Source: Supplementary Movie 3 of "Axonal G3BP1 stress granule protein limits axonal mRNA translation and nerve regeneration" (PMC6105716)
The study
The authors study G3BP1, a stress granule protein, in axons of cultured adult rat dorsal root ganglion (DRG) sensory neurons and in rat sciatic nerve, and ask whether it bears on local protein synthesis and axon growth.

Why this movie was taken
It is one of a set of photobleaching (FRAP) tests using reporters for different mRNAs. The reporter here is membrane-anchored (myristoylated) mCherry whose mRNA carries the 5' and 3' untranslated regions of Gap43; the anchor limits diffusion, so signal returning after bleaching is used as a readout of local synthesis. Left panel: axon of a DRG neuron co-transfected with BFP (control). Right panel: axon of one co-transfected with G3BP1-BFP. Only reporter intensity is shown, in false colour from 0 (black/blue, low) to 255 (red/white, high). Dashed boxes mark the bleached regions. Confocal; the printed clock runs from -30 s (pre-bleach) to 900 s; 0 s is the first post-bleach frame, then images every 30 s. Scale bars 10 µm.

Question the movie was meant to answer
How does reporter fluorescence in the boxed region change over time after bleaching, and does this differ between the two panels?

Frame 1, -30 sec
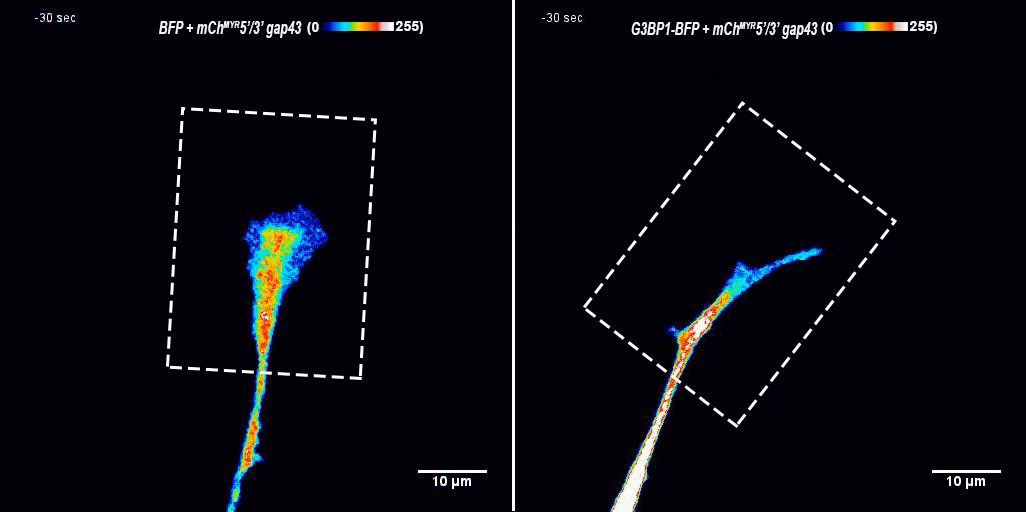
Each panel shows the distal end of a regenerating-type adult sensory axon, where a long shaft delivers membrane, proteins and mRNAs to the growing tip. In other work, the Gap43 3'UTR recruits RNA-binding proteins that carry the transcript into axons, where ribosomes can translate it far from the cell body. Here the Gap43 UTRs drive myristoylated mCherry, which inserts into membrane near where it is made. G3BP1 can bind mRNAs and assemble them into granules, so extra G3BP1 might hold some transcripts back from ribosomes; whether it affects this one is the question. Bleaching will erase the existing mCherry in the boxed tips, so returning signal would have to come from new synthesis or from protein entering along the shaft.

Before bleaching, both tips are well stocked with reporter. The control axon widens into a fan-shaped growth cone, with most signal in its neck and thick centre and little in the thin peripheral lamella, probably because there is less membrane there. The G3BP1 axon ends in a narrow tip with a slender process, and its shaft is saturated, leaving a large unbleached pool next to the box. This accumulated protein says nothing yet about current translation, and G3BP1 itself is not shown.

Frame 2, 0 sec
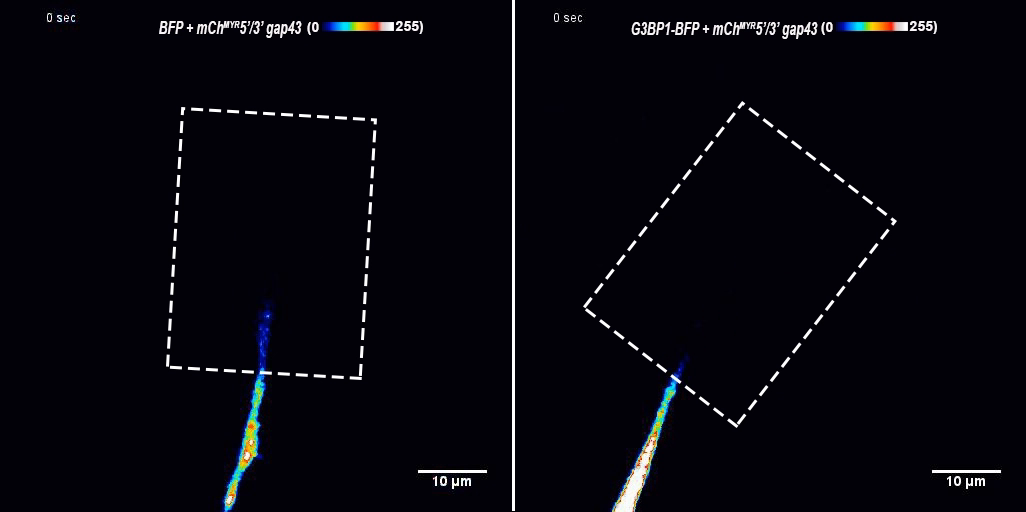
The laser has destroyed the mCherry fluorophores in both tips, but the bleached protein presumably stays in the membrane. The growth cone and the slender tip have gone dark rather than retracted, as far as this channel can tell. The Gap43-UTR mRNA and ribosomes probably survive, so newly made reporter could now show against an almost empty background.

The starting points are not identical. The control keeps a faint streak along roughly the first 10 µm of its neck, while the G3BP1 axon keeps only a short stub at the box edge. Both could be incompletely bleached reporter or unbleached protein that slipped in from the shaft, so neither counts as synthesis yet. The G3BP1 shaft has also dimmed just outside its box, by stray bleaching or exchange across the border, though its saturated pool remains farther back. Recovery spreading from the shaft would suggest transport or diffusion; signal arising separately in the distal tip would better suggest local translation.

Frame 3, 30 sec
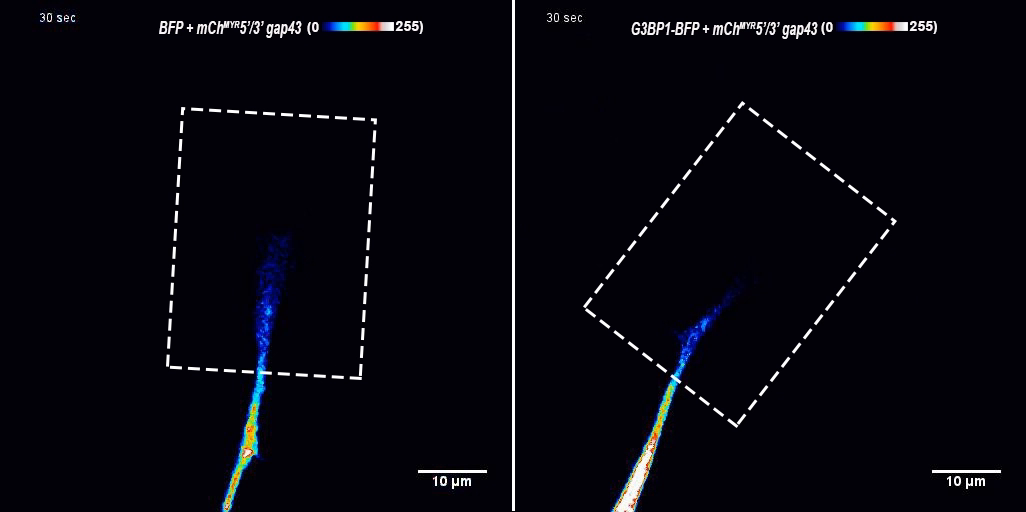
Unbleached reporter appears to be flowing from both shafts into the emptied tips. In each axon the signal is continuous with the shaft and fades distally, with no separate patch lighting up in the far tip. Within 30 s the visible front has moved from about 10 to 20 µm past the box edge in the control, and from about 4 to almost 20 µm in the G3BP1 axon, which also refills a small side spur. The returning signal outlines the old neck and slender process, so the axons did not retract.

mCherry typically needs many minutes to mature, so reporter translated since the bleach should still be mostly dark. Diffusion along the membrane, perhaps with vesicle transport, explains this phase better; the anchor slows exchange but does not stop it. The G3BP1 axon's larger advance probably reflects its saturated shaft pool, so it does not yet tell us how G3BP1 affects translation.

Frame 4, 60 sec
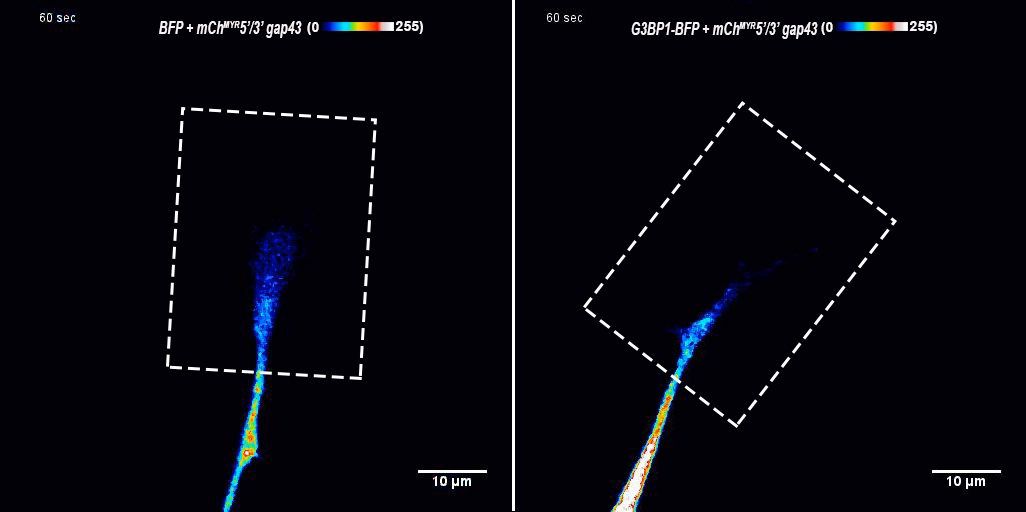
Both axon tips are still refilling from their shafts, but their shapes now spread the incoming reporter differently. In the control, the visible front stays about 20 µm past the box edge while the neck brightens and the signal broadens into the growth cone's centre. Anchored mCherry is probably spreading into a larger membrane area there, which dilutes it. In the G3BP1 axon, the base of the tip brightens and faint, broken signal reaches nearly 30 µm along the slender process, where less membrane has to be filled.

The shafts behave like donors. The control's brightest varicosity patch shrinks while small bright spots appear closer to the box, perhaps vesicles moving distally or simple redistribution. The G3BP1 shaft's saturated zone extends back toward its box edge.

The dim distal specks could be transported vesicles or signal near the detection limit. At 60 s, mCherry maturation still makes local synthesis an unlikely source, so the panels do not yet separate any translational effect of G3BP1.

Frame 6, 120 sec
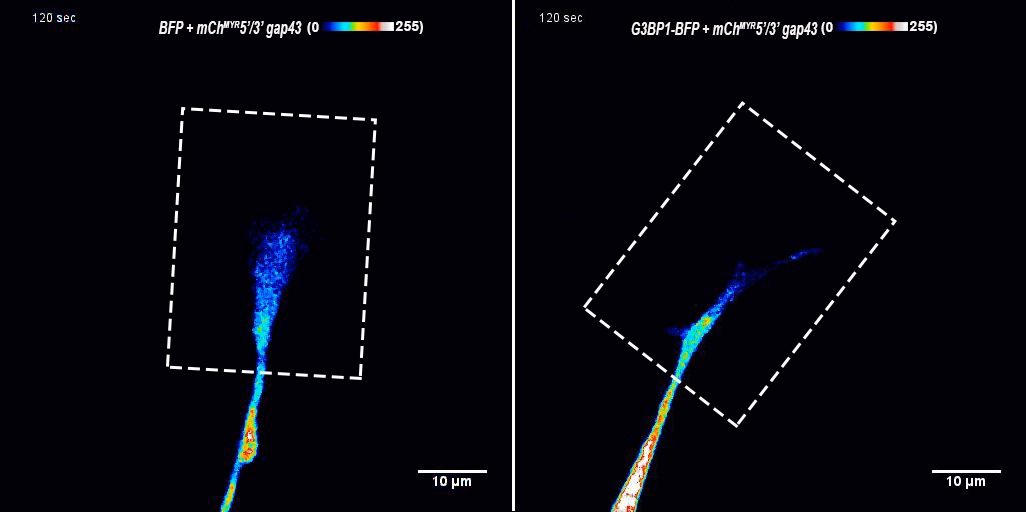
Shaft-derived reporter is still the likeliest source as both tips keep filling, now more by getting brighter than by advancing; the control box has regained about 25% of its starting signal and the G3BP1 box about 33%. In the control, mCherry builds up in the neck and growth cone centre, and faint signal reaches the distal margin, about 23 µm past the box edge. Brightness still fades distally, but the wide centre already holds as much reporter per micrometre of axon as the neck, as expected if its larger membrane area takes up what arrives. The thin shaft just outside stays about as bright as before, so reporter leaving it is probably being replaced from behind.

In the G3BP1 axon, the swollen base brightens, the side spur fills, and the slender process becomes traceable for about 30 µm. Its far segment outshines the stretch behind it, so simple diffusion through a uniform process is not enough; vesicle delivery or more membrane there could explain it. Local synthesis could too, but mCherry maturation makes that unlikely this early.

The control varicosity has brightened again, so its earlier shrinkage was probably passing redistribution, not depletion. G3BP1 has not visibly blocked this early refilling, which probably says little about translation.

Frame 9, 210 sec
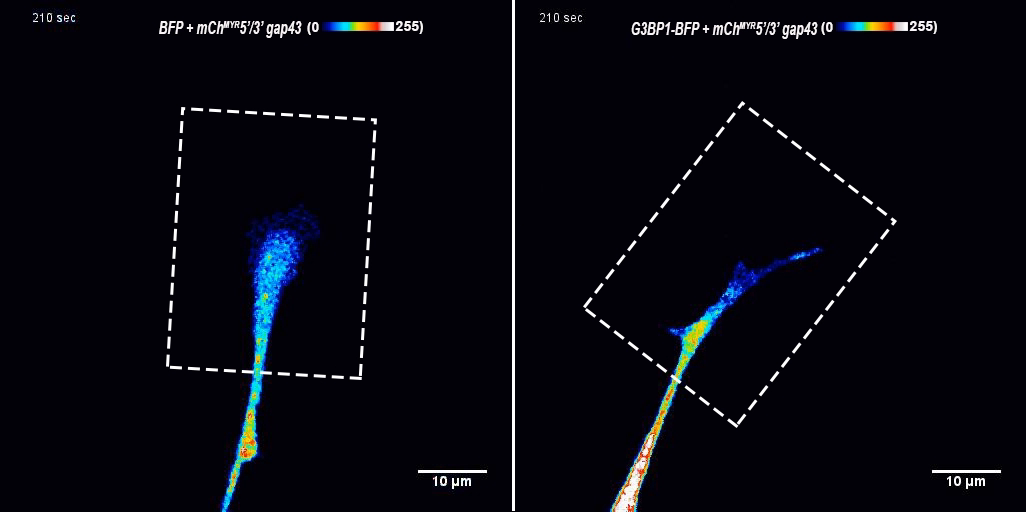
Both tips keep gaining reporter at nearly the same, slowing rate: between 120 and 210 s each regains roughly another 12-13% of its own starting signal, reaching about 38% in the control and 45% in the G3BP1 axon. A falling rate with no difference between the axons is what refilling from a shaft would give as the concentration difference shrinks.

In the control, the growth cone centre takes up most of the gain, and a faint fan marking the thin peripheral lamella becomes easier to see. The varicosity's saturated core shrinks to a few specks, while the thin shaft leading to the box brightens at 210 s and small bright spots lie along it and in the neck, so the varicosity may be passing mCherry forward. The spots may be transport vesicles, although single spots cannot be followed at 30 s intervals.

In the G3BP1 axon, the base, spur and distal process all brighten, still with a dim stretch before the far segment. That stretch already held only about two-thirds as much reporter as the far segment before bleaching, so less membrane there explains part of the contrast. The contrast is now stronger than it was then, so some cargo may also have been delivered ahead, to the far end.

Reporter translated before the bleach but not yet fluorescent could also be maturing in both tips, so neither gain can be credited to new synthesis.

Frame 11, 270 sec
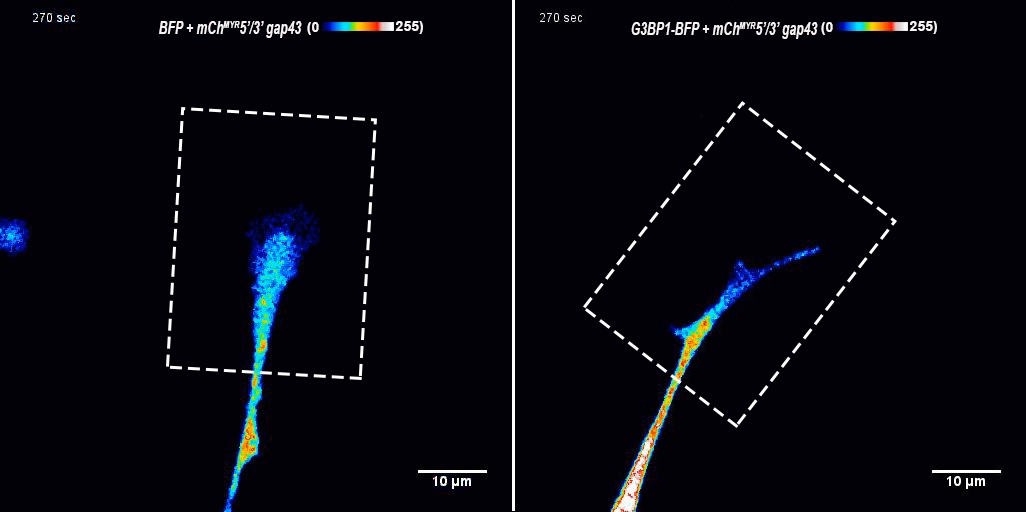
Both tips are still gaining reporter, more slowly in the control than in the G3BP1 axon: by 270 s the control holds about 44% of its starting signal and the G3BP1 axon about 53%. In the control, the gain is spread along the whole growth cone, with the neck, the centre and the thin lamella all brightening by about 10-20%, so reporter entering the neck is being passed on rather than held there. A bright spot sits just outside the box at 240 s, and a similar one lies about 4 µm inside the neck at 270 s. If it is one vesicle, it averaged roughly 0.2 µm/s, slow enough to include pauses, but its identity is uncertain. The varicosity stays well filled, so it seems to be resupplied from behind.

In the G3BP1 axon, the swollen base brightens most, and the dim stretch of the slender process fills in. The process therefore becomes more even and approaches its pre-bleach profile, in which that stretch already held less reporter than the far segment. Spreading reporter and a real difference in membrane along the process both fit.

Brightness in both tips still falls away from the shaft, pointing to supply from it, without a clear translational difference; if anything, the G3BP1 tip has refilled the larger share so far. The fluorescent body that appears abruptly far from the control axon is probably drifting cell material, not recovery.

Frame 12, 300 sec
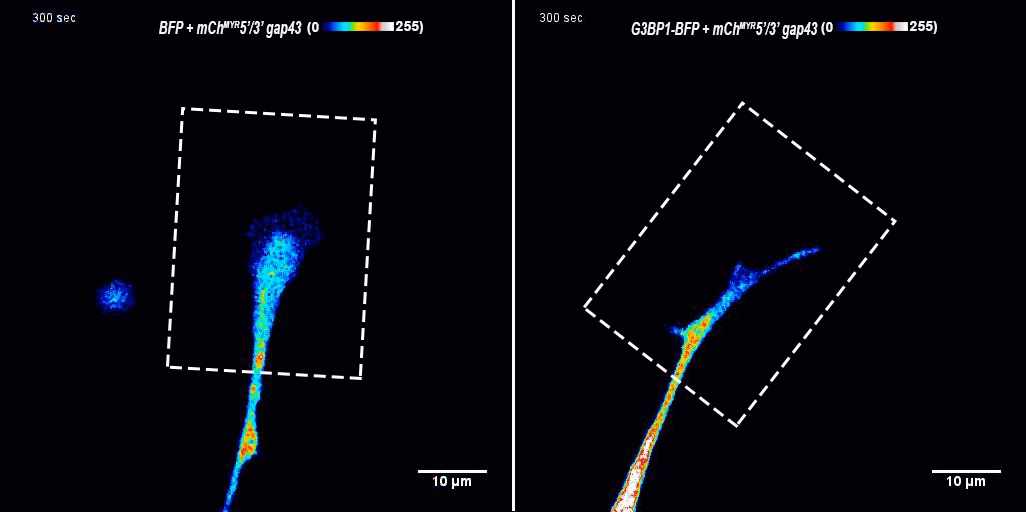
The control growth cone is still being loaded from its shaft, and reporter now reaches farther along the neck: a brighter streak extends about 12 µm past the box edge into the cone's centre, and the thin lamella shows slightly more clearly. The varicosity stays full, so supply from behind probably keeps pace with what it passes on.

The brightest spot in the neck is now only about 2 µm inside the box, rather than 4 µm, and another sits just outside. They could be new arrivals or vesicles that paused or reversed, so my earlier 0.2 µm/s forward speed for a single vesicle is unreliable.

In the G3BP1 axon, the base barely changes while the slender process becomes more continuous, as expected if reporter is spreading along it. At five minutes some newly made mCherry could be starting to mature, but neither tip shows a source separate from the shaft. The isolated body moved about 17 µm independently of the axon, confirming that it is drifting material.

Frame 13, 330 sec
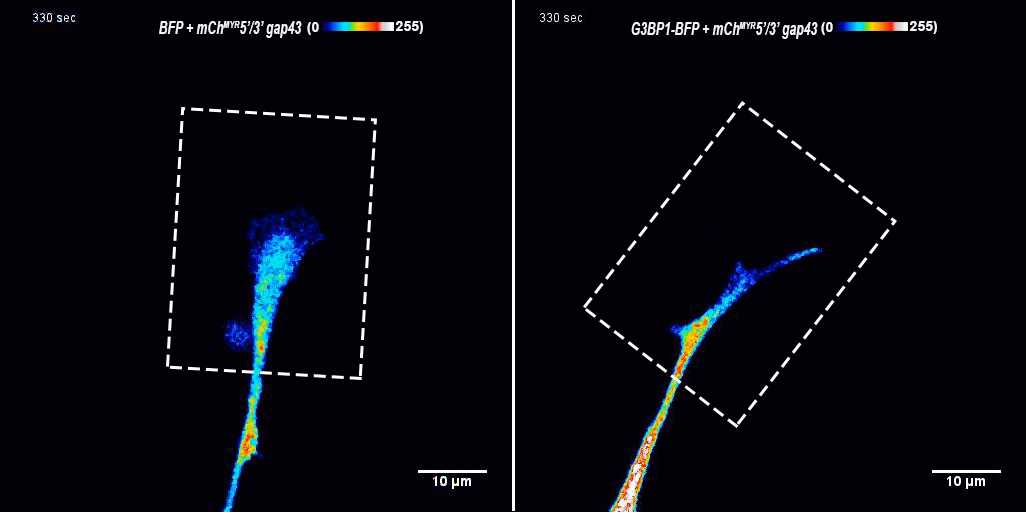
Reporter is being redistributed along the control axon more than it is being added. The bright neck spot, about 2 µm inside the box at 300 s, is replaced by a weaker one about 3.5 µm in with a diffuse patch at 6 µm, while the neck at the box edge evens out. A vesicle cluster advancing and dispersing would fit, as would different cargo. The growth cone centre and lamella barely change and the varicosity stays full, so supply and spreading look nearly balanced over this interval.

In the G3BP1 axon, the swollen base fills slightly more, and the slender process brightens at its far end over a stretch that stays dimmer. The change at the far end is small enough to be noise. The whole tip now holds about 57% of its starting signal, so extra G3BP1 has not stopped most of the early refilling.

The drifting body has moved about 18 µm and now lies beside the control neck, inside the box. It would inflate a whole-box measurement without any synthesis. Neither tip yet shows a translation-specific signal.

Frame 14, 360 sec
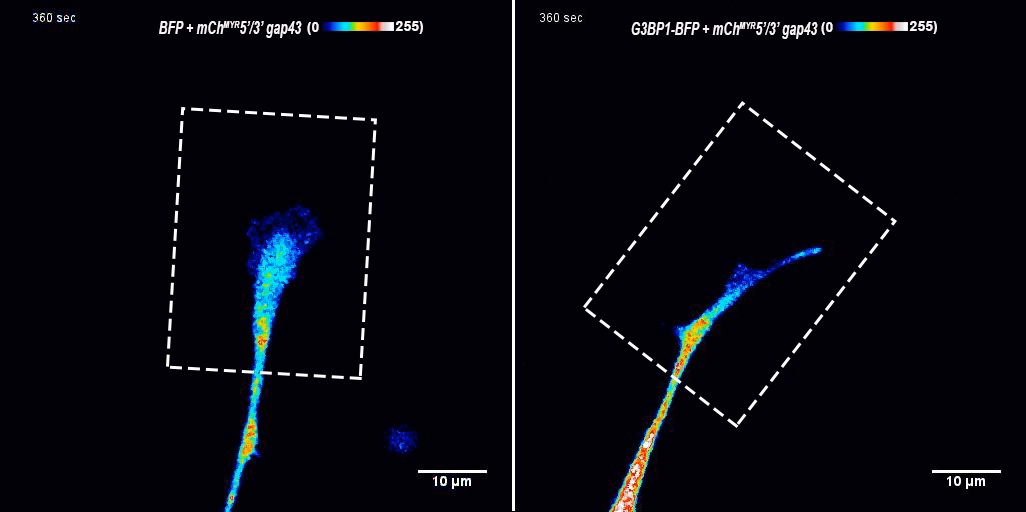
Net filling pauses in both tips. In the control, the growth cone centre holds its level, while the neck, the thin shaft outside the box and the varicosity all carry roughly 15% less reporter than 30 s earlier. Less material was therefore on its way to the tip, perhaps a gap between cargo deliveries. The bright spot (now about 4.5 µm past the box edge) and the patch beyond it (about 7 µm) have each shifted by no more than about 1 µm. If they are the same structures, they are nearly stalled, far below typical fast axonal transport, so slow clusters or local membrane pools fit better than my picture of a cluster dispersing. The lamella's margin becomes more scalloped, probably ruffling, without clear brightening.

The G3BP1 tip stays at about 57% of its starting signal, the first interval without a gain. Its shaft outside the box is losing saturated signal, so the supply may be thinning. The slender process is more continuous and its far end stays bright; reporter may be collecting at the blind end, though slow local production is possible.

The drifting body has left the control box, removing its contribution. Recovery is still graded in brightness from both shafts.

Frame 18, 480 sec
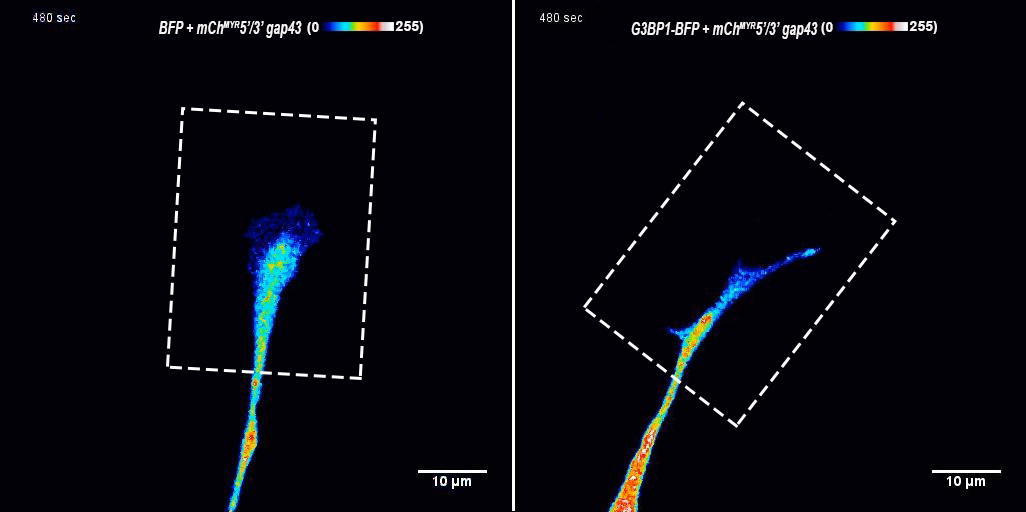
The control growth cone's centre is now gaining reporter, by about a tenth since 360 s, while its neck loses its hot spots, so the gradient from shaft to cone is flattening. By 480 s the centre is brighter and the lamella more evenly filled. The brightest neck spot lies about 6, 4 and then 7 µm past the box edge before dispersing, with another just outside. My stalled-cluster reading therefore looks wrong: successive or moving cargo fits better. Forward spread could account for the centre's gain, though some protein made since the bleach may now be maturing.

The G3BP1 axon has stopped recovering and is moving reporter distally: the first few micrometres of its base lose about a fifth of their signal, while the stretch from 14 to 23 µm gains about a fifth, and the tip as a whole slips from about 57 to 55% of its start. The side spur lengthens by about 1 µm, probably as a filopodium extends or fills. The saturated core of the shaft breaks up, most clearly far from the box, so a weaker supply or imaging bleaching could explain this plateau as well as translational repression.

The control is still gaining and the G3BP1 axon is not, although the G3BP1 axon still holds the larger share of its own starting signal.

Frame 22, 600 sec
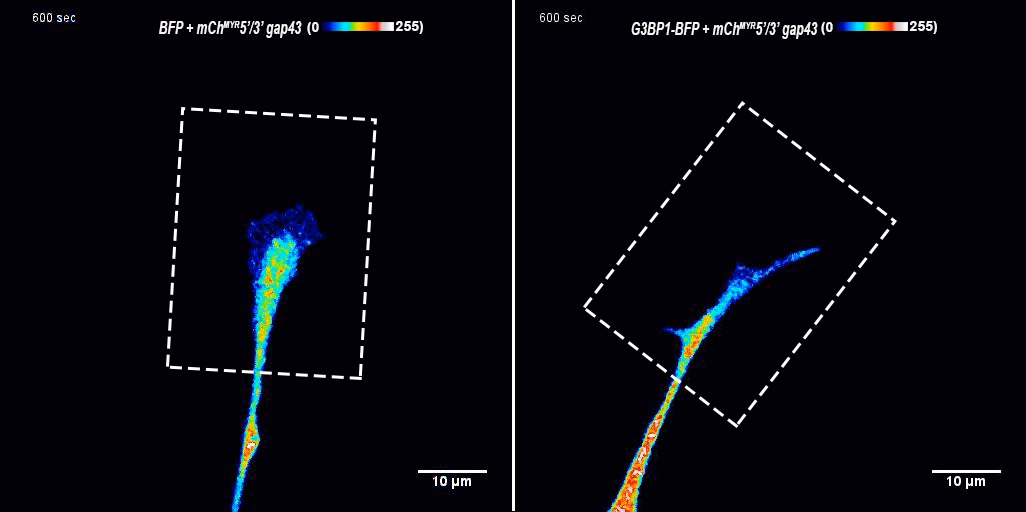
The control growth cone's centre keeps gaining reporter while its supply line does not. Bright cargo-like spots cross the neck about 4-6 µm past the box edge from 510 to 570 s. From 540 s the centre, 11-16 µm in, holds its own bright patches, and by 600 s it is at least as bright as the neck at the border and brighter than the thin shaft outside. The varicosity's saturated core has enlarged while that shaft stays dim, so material may be collecting there instead of moving on. A central maximum is what steady local synthesis could produce, and maturation time now permits some: in yeast, mCherry takes roughly 17 min (PMC5802385). However, the thick centre was also bright before bleaching, so delivered reporter accumulating in its larger membrane content fits too.

The G3BP1 axon stays near its plateau: the base loses its hottest patch, the widening beyond it brightens slightly, and the far segment becomes more even, suggesting redistribution. Its shaft is no brighter than at 480 s, so weaker supply remains a possible reason for the plateau, alongside reduced synthesis and imaging bleaching.

The continuing control gain has now closed the gap: both tips hold about 56-57% of their own starting signal, so their totals at this moment show no deficit with extra G3BP1.

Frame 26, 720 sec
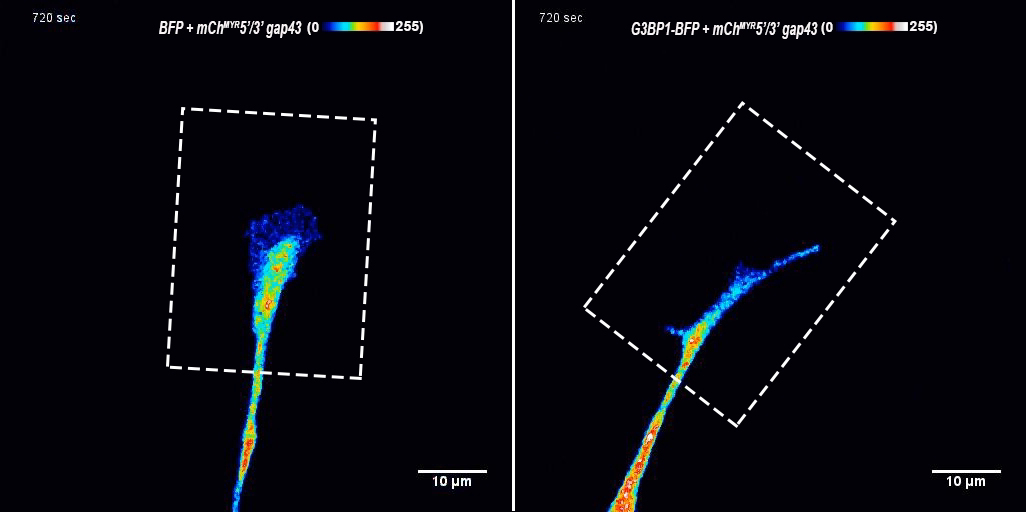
The control growth cone is now shuffling its reporter more than gaining it. A compact bright spot stays about 17-18 µm past the box edge from 630 to 690 s, then fades, and by 720 s the brightest spot is about 10 µm in, while the cone as a whole gains only about 2% of its starting signal. Bright spots at 6-9 µm one frame earlier would fit cargo moving forward, but turnover of separate spots fits too. The varicosity slims and loses its saturated core by 720 s as the shaft between it and the box brightens, so my suggestion that material was trapped there looks wrong: it was probably held briefly and then released. The lamella does not advance.

The G3BP1 axon remains on its plateau at about 56% of its start, still graded from its bright shaft. Its slender process is dimmer than the control's centre, but it was dimmer before the bleach as well: the outer half of the process has regained over 60% of its own starting signal, about the same as the control's distal centre. Its distal filling therefore gives no sign of lower local synthesis; the clearest remaining contrast is in time, with the G3BP1 axon flat and the control still creeping upward.

